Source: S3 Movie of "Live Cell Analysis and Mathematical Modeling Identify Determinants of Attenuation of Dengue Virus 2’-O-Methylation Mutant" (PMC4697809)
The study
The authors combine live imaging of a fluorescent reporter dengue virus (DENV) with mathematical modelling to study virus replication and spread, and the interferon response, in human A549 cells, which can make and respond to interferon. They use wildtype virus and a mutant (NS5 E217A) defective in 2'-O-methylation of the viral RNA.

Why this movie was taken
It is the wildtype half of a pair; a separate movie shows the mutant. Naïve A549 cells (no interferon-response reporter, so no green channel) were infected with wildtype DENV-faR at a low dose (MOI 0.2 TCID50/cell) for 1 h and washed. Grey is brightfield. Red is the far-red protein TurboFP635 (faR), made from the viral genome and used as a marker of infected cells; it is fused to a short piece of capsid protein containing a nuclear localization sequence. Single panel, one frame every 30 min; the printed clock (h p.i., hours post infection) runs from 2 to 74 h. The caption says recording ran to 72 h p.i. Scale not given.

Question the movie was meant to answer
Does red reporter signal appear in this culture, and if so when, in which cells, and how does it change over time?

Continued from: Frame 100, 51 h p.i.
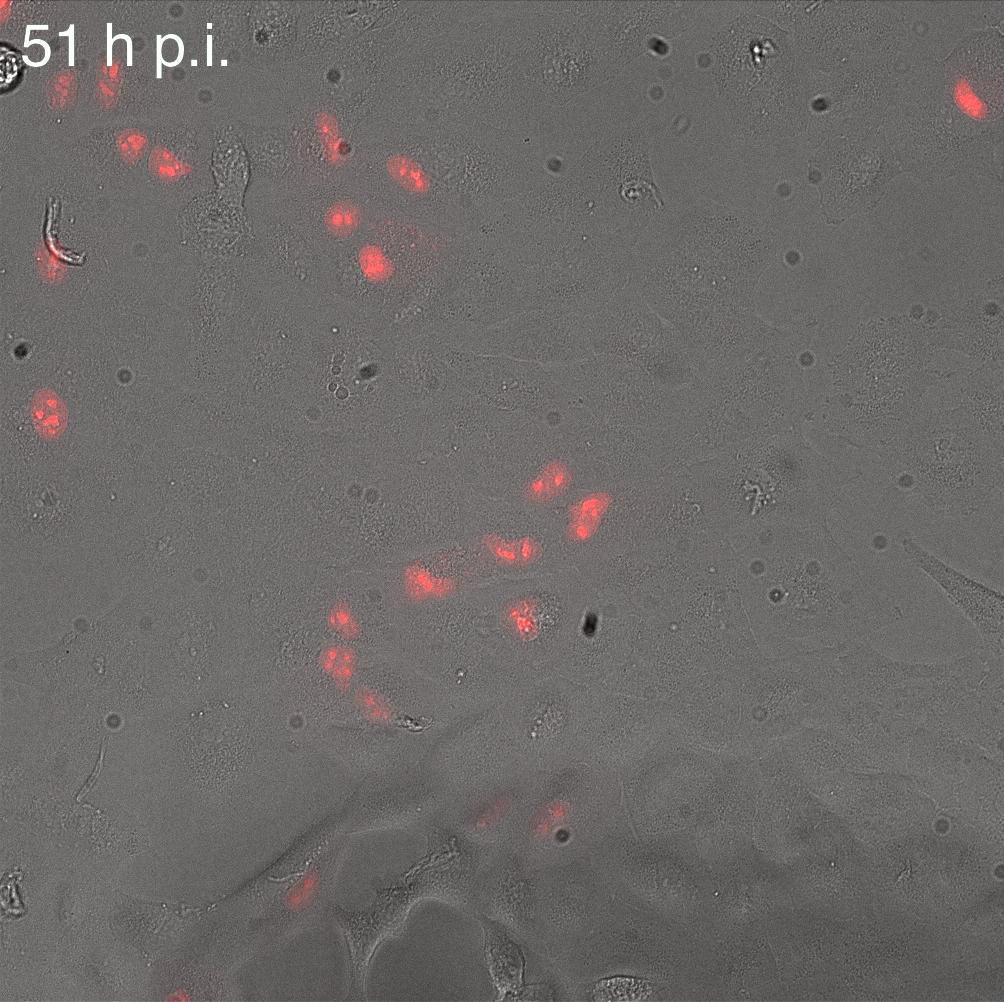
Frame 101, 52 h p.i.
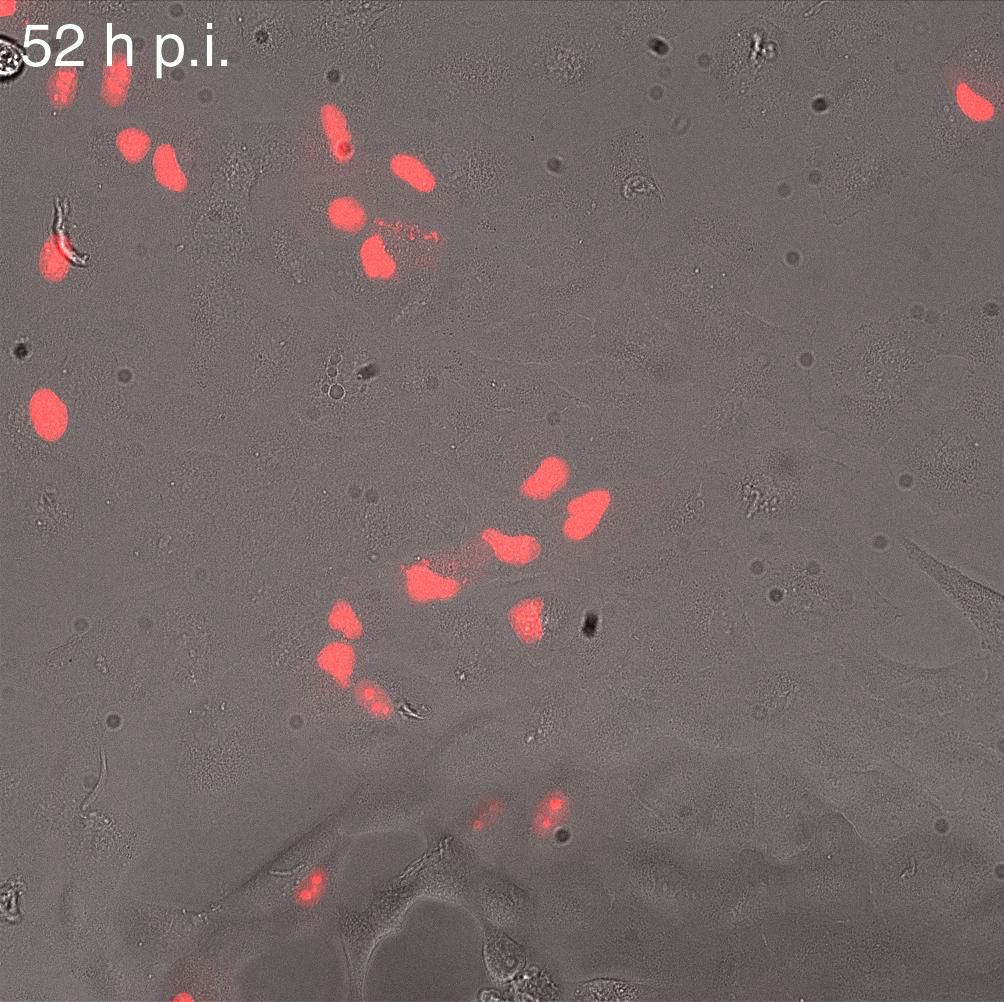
The established dengue infections persist, and the TurboFP635 loss at 51 h was not biological. Every positive nucleus regains its brightness within an hour, together with the field's tint, which is too fast and too uniform for new viral translation and supports the acquisition dip I suspected. The same infected cells are positive as before, with no convincing new one, so spread is still slow even now that dim cells should be detectable again.

The youngest infections, near the lower edge, show two or three sharp reporter foci per nucleus, fitting nucleolar binding of the capsid fragment while reporter is still scarce. In the older cells the display again saturates and hides this pattern. Cytoplasmic granules persist beside two indented nuclei, and another bright nucleus is flattened against a granular, probably vesicle-rich region.

Unlabelled A549 cells remain active: the elongated cell beside the upper-left family has flattened, while one at the bottom edge has rounded and blebs, either dividing or dying.

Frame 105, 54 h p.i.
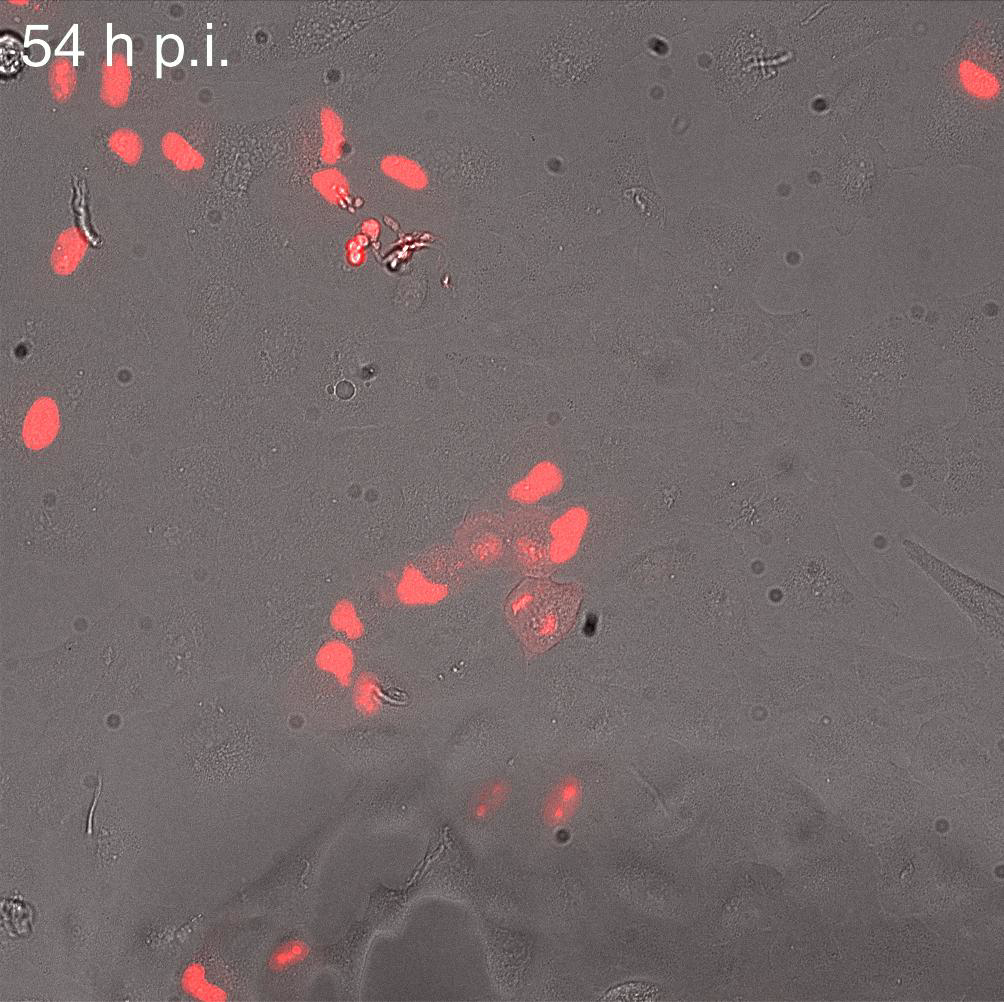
The first clear death of a dengue-infected A549 cell occurs now, while infected neighbours are still dividing. The upper-family cell with the indented nucleus and cytoplasmic granules broke into a cluster of round, membrane-bound bodies within about half an hour. TurboFP635 is concentrated in a few, probably nuclear fragments, and the rest have since shrunk into strands. This looks like apoptosis, though no caspase marker confirms it. Heavy viral load or interferon signalling could have triggered it; its equally bright relatives survive. The granules may have signalled stress, but the other granule-bearing cell remains intact.

In the middle family, a bright cell condensed, formed a metaphase plate and split into two blebbing, bridged daughters within about 1.5 h. The cell below followed and now shows two parallel bars, as in anaphase. Part of the reporter again outlines these chromosomes, strengthening the case that the capsid fragment binds chromatin. Few new infections are evident.

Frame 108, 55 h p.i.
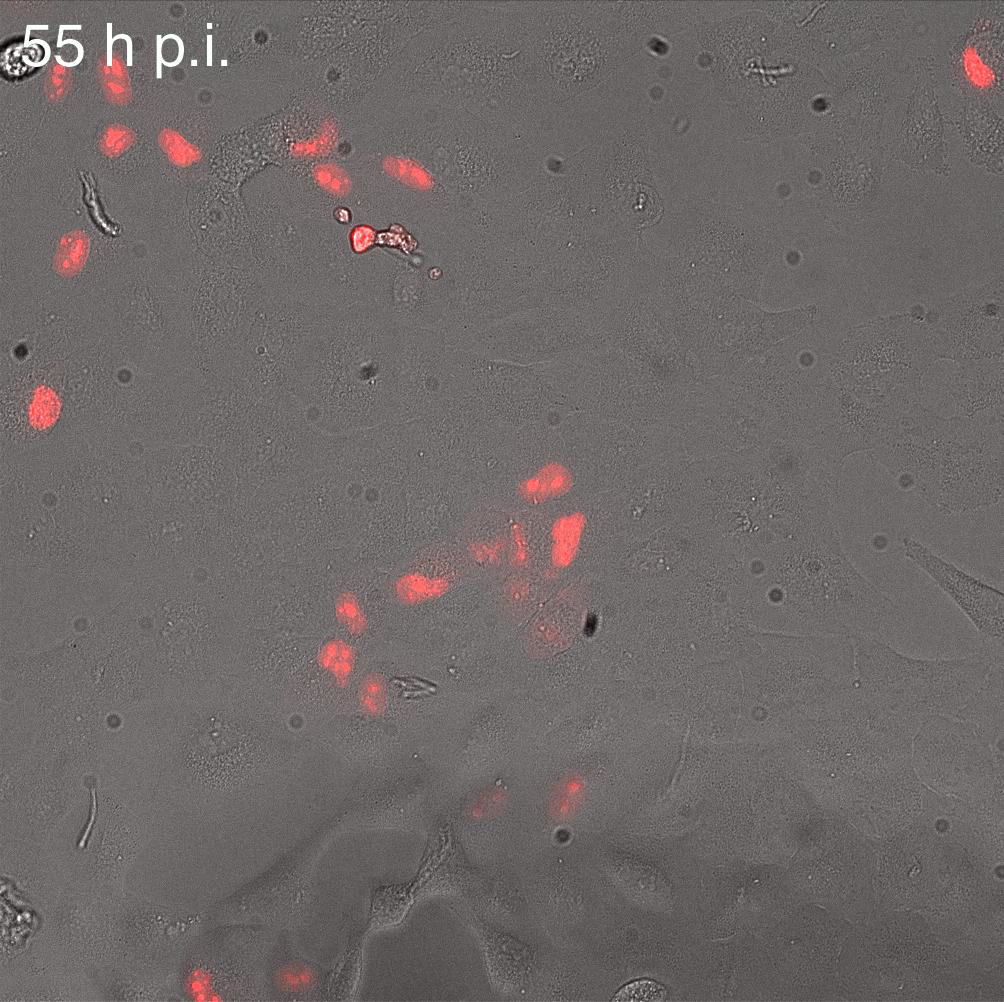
Dengue-infected A549 cells complete mitosis while the dead cell's remains condense. The lower anaphase cell had separated by the next half-hour: its TurboFP635 bars gave way to two dim, speckled areas, and a cell border now lies between them. Reporter remains partly cytoplasmic, fitting unfinished nuclear re-import. The pair above is also respreading. The apoptotic fragments have gathered into one compact, reporter-rich body with a shrivelled tail, and no second infected cell is dying.

The signal fell in all cells at once only in the latest frame, matching the earlier acquisition dip, and it again uncovers nucleolar patches. The left-edge nucleus instead looks finely mottled, possibly chromatin condensing before mitosis. In the upper family, one nucleus is now bent beside a granular cytoplasm with a retracting edge; stress is possible, but ordinary movement could do this too.

An unlabelled cell briefly rounded with a midline plate, so uninfected or still-silent cells keep dividing. No new infection is evident.

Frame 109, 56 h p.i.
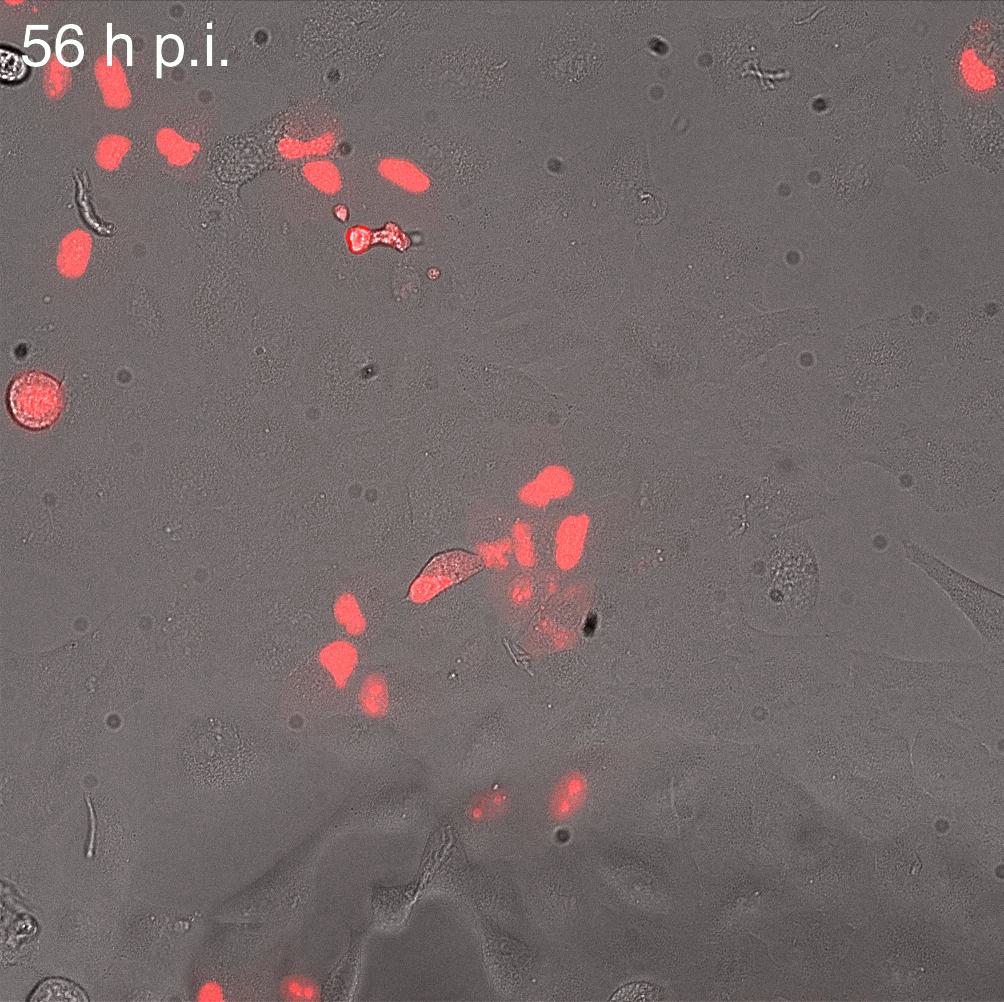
Another dengue-infected A549 cell is entering mitosis, while a second appears to be collapsing. The left-edge cell, whose mottled nucleus I thought might be condensing, has detached its margins and rounded up. TurboFP635 now fills the cell around a brighter central mass, as expected if the nuclear envelope has opened and some reporter stays on chromatin. Heavy viral translation has therefore not blocked mitotic entry here.

In the middle family, the cell with a bright nucleus beside vesicle-rich cytoplasm has retracted into a sharp-edged spindle. Its nucleus is still whole and pushed to one end, and faint reporter fills the granular cytoplasm. This is probably early death, though mitotic rounding or transient retraction is possible. The upper-family cell with the bent nucleus remains intact, its nucleus still curved around granular cytoplasm, so whether that shape is a warning stays open.

The newer mitotic daughters just above have regained compact bright nuclei, while the lower pair still has diffuse, patchy reporter, fitting later re-import. The general brightening is recovery from the acquisition dip. No new infection is convincing.

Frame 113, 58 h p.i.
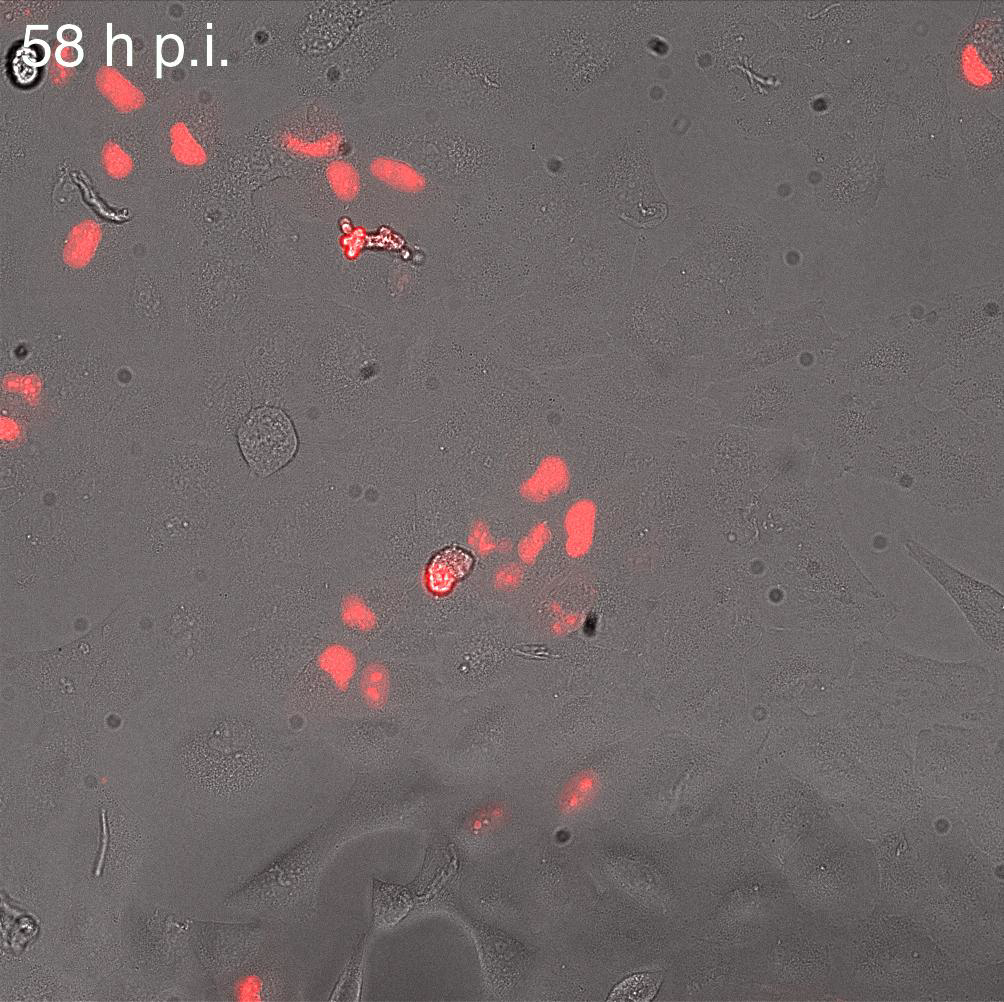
Dengue-infected A549 cells again show two fates here: one completes mitosis while another is probably dying. The left-edge cell, round at 56 h, cleaved into two daughters within half an hour. They respread over the next hour, and TurboFP635 has resolved from whole-cell signal into two nuclei, one still lobed and patchy, as expected if envelopes are re-forming and re-importing reporter. So this heavily loaded cell finished division as well as entering it.

The retracted middle-family cell instead shrank into an oval and stayed contracted. It now has a coarse, blebbed surface, with reporter in irregular clumps toward one end. With no visible plate or cleavage over about 2 h, mitosis is less likely and apoptosis more so, though no death marker tests this. Of the dividing pair beside it, one daughter has regained a compact nucleus while the other remains patchy.

An unlabelled cell beside the lower middle-family nuclei rounded and flattened again, probably dividing, and another is now rounding. New infections may be starting: faint TurboFP635 appeared at about 57 h in an oval just below the first dead cell, where a flat cell already lay, and to the right of the middle family. So near background, these could be late first-round or second-round infections.

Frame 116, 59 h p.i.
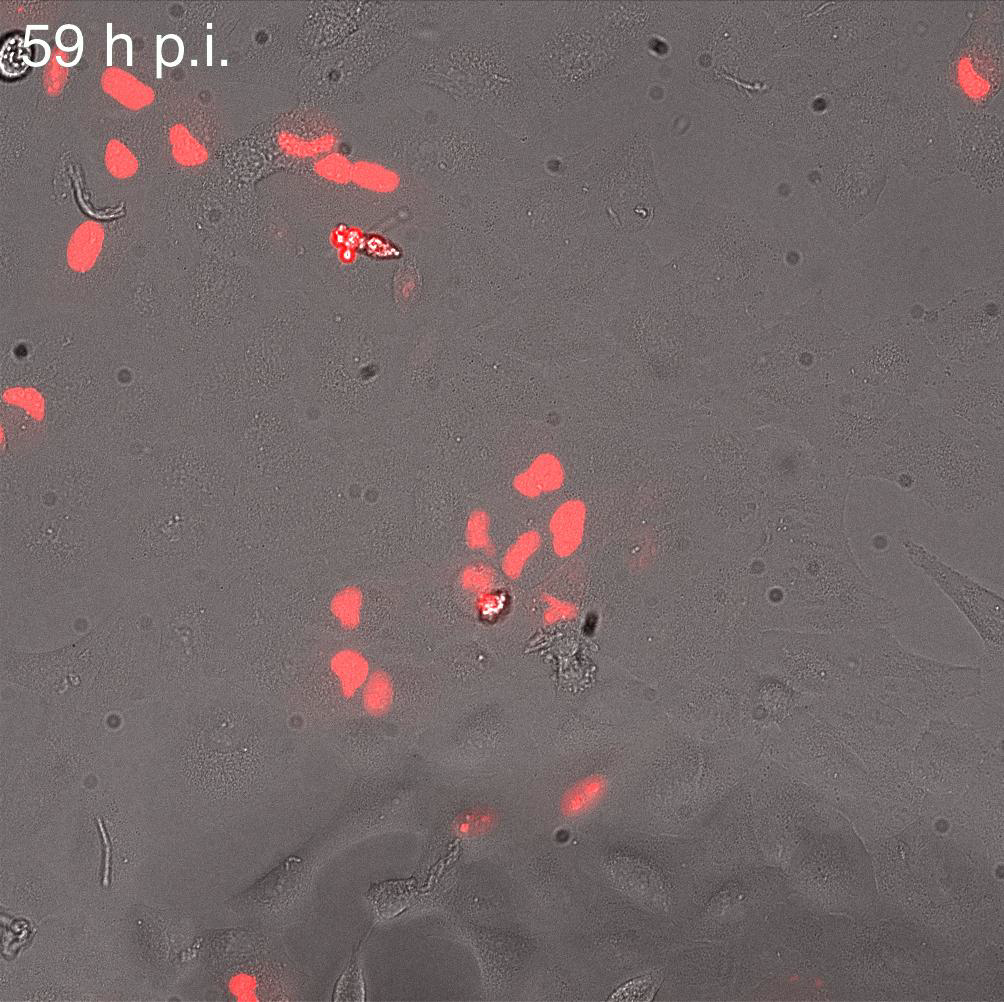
Death of the retracted middle-family cell is now convincing, making it the second infected A549 cell to die. It held its oval shape for half an hour, then condensed into a granular, reporter-rich core within a pale halo, perhaps a swelling or failing membrane. It is now a small refractile body displaced against its neighbours. This fits apoptosis, possibly with secondary membrane rupture, though no marker tests that.

Infected neighbours are finishing post-mitotic repair: the patchy daughter nucleus beside it and the left-edge daughter have become compact and brighter, fitting completed TurboFP635 re-import.

New infections are probably emerging. The faint oval beside the first dead cell's remains keeps brightening, with brighter internal patches as in a nucleus, and sits inside a flat, outlined cell, so a dead-cell fragment is unlikely. Dim signals also lie to the right of the middle family and at the bottom edge. Their lateness would suit second-round infection.

Unlabelled cells still divide: one below the middle family contracted at 59 h and is now two blebbing daughters, and another beside it rounded and flattened within about half an hour.

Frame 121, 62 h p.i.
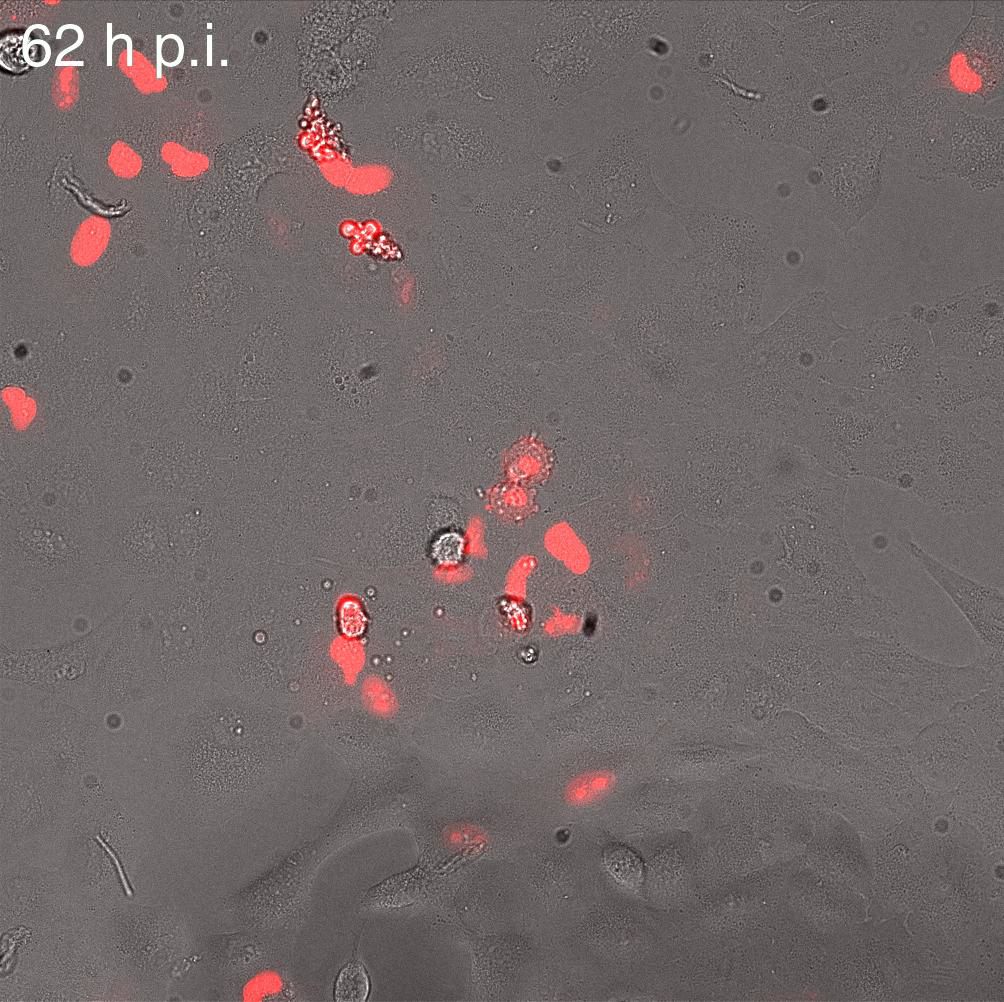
Death among dengue-infected A549 cells is accelerating: two more broke apart, making four. In the upper cell of the lower middle-family group, the nucleus collapsed into rounded lobes at 60 h as vesicles spilled out, then condensed into a compact reporter-rich body while the vesicles scattered. In the upper family, the bent-nucleus cell burst into TurboFP635-filled bodies within half an hour around 61 h, some 6 h after its nucleus first bent, so that shape and its granular cytoplasm may have been early stress. Both look apoptotic. An unlabelled cell beside the middle family rounded and became a rough, refractile ball, probably dying, though a faulty division is possible.

Heavy viral load still permits mitosis: the top middle-family cell rounded, spread its reporter and split into two blebbing daughters within an hour. An unlabelled cell also cleaved near the lower edge.

Second-round infection now looks likely. The faint oval by the first dead cell and the signal right of the middle family both strengthen, and a few other dim nuclei emerge, mostly around the upper family. Their delay fits release from first-round cells plus about 23 h of silence.

